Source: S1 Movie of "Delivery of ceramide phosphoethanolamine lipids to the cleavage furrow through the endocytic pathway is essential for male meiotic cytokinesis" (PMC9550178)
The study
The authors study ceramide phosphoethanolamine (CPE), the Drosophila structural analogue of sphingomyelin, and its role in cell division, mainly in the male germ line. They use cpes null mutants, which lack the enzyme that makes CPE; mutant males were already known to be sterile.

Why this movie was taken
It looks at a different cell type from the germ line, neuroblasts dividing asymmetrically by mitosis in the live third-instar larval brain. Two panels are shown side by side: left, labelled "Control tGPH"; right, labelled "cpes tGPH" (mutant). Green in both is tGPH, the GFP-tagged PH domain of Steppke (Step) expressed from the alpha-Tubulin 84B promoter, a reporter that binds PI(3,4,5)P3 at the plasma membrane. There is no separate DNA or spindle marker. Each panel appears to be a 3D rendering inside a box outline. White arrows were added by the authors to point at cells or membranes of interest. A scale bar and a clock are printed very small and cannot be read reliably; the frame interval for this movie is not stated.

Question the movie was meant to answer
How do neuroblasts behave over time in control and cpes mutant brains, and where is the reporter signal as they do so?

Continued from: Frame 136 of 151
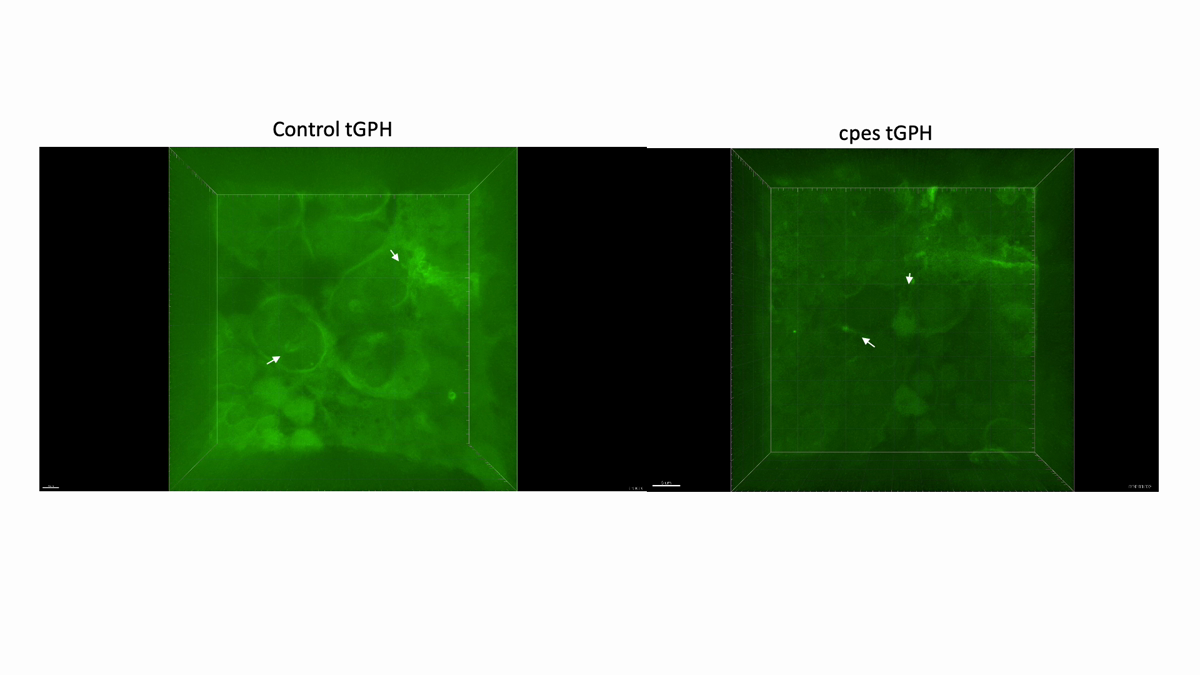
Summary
A neuroblast divides by rounding its cortex, then pinching off a small daughter with an actomyosin ring, while membrane is remodelled at the furrow. tGPH reports PI(3,4,5)P3 here through its membrane-to-cytoplasm balance. The frame interval is unknown, so times are frame numbers. The two recordings play one after the other: the control moves from about frame 18 to 60, the mutant from about 79 to 137, and each is a held image otherwise.

In the control, the lower arrowed cell keeps a round tGPH rim through frame 31. From about frame 34 both arrowed cells lengthen and furrow, and tGPH gathers at each partition (frames 40–52). It collapses to a streak in one and a compact pair of spots in the other, and both have nearly faded by frame 61.

In the cpes brain, the upper arrowed cell elongates at frames 80–83 and leaves a small lobe by frame 86. Two tGPH spots at its neck converge from frame 89 and merge by about frame 104. The lower cell elongates from about frame 98, and its two spots converge from frame 107 to become one by frame 122. A spot with a tail remains at the end.

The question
The movie answers largely. Control neuroblasts carry tGPH at the cortex, then concentrate it at the cleavage membrane before it fades. Both cpes neuroblasts do the same: they elongate, bud off a smaller lobe, concentrate tGPH at the neck, and close the furrow as far as the image resolves. CPE is therefore not required in these cells for tGPH to gather at the division site or for the furrow to ingress. This contrasts with the study's spermatocyte movies, in which control cells divide but cpes cells end round and apparently undivided. Abscission is not shown in either genotype. With two cells per genotype, unknown intervals and different brightness, subtler differences in timing or amount cannot be judged.

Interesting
1. The two mutant furrows close along almost the same course. Their paired spots start about 20 pixels apart and stand at about 14, 9, 7 and 5 at successive timepoints, slowing toward closure. Furrow ingression without CPE therefore looks orderly rather than erratic. I am fairly sure of the pattern, but no control furrow lies flat enough to compare. Sqh-GFP imaging of ring diameter in both genotypes, at a stated interval, would test whether the rate is normal.

2. tGPH rises at the furrow and falls after closure, in all four cells. PI(3,4,5)P3 may peak during ingression and then be removed, although bunched membrane would also brighten: in other neuroblasts, membrane domains flow toward the furrow in anaphase (PMC8174105). I am sure of the pattern and less sure of the cause. A neutral membrane marker, a non-binding PH mutant and a PI3K inhibitor would separate these.

3. The compact spot left after closure nearly fades in the upper cell of each brain, but lasts to the end of the recording in the lower cpes cell. As it varies within the mutant, it need not be a defect, and normal neuroblasts keep myosin at the midbody for several divisions (PMC4544045). Slow abscission remains possible. Confidence is low. Septin or Pavarotti markers, with longer recordings of many cells, would test it.

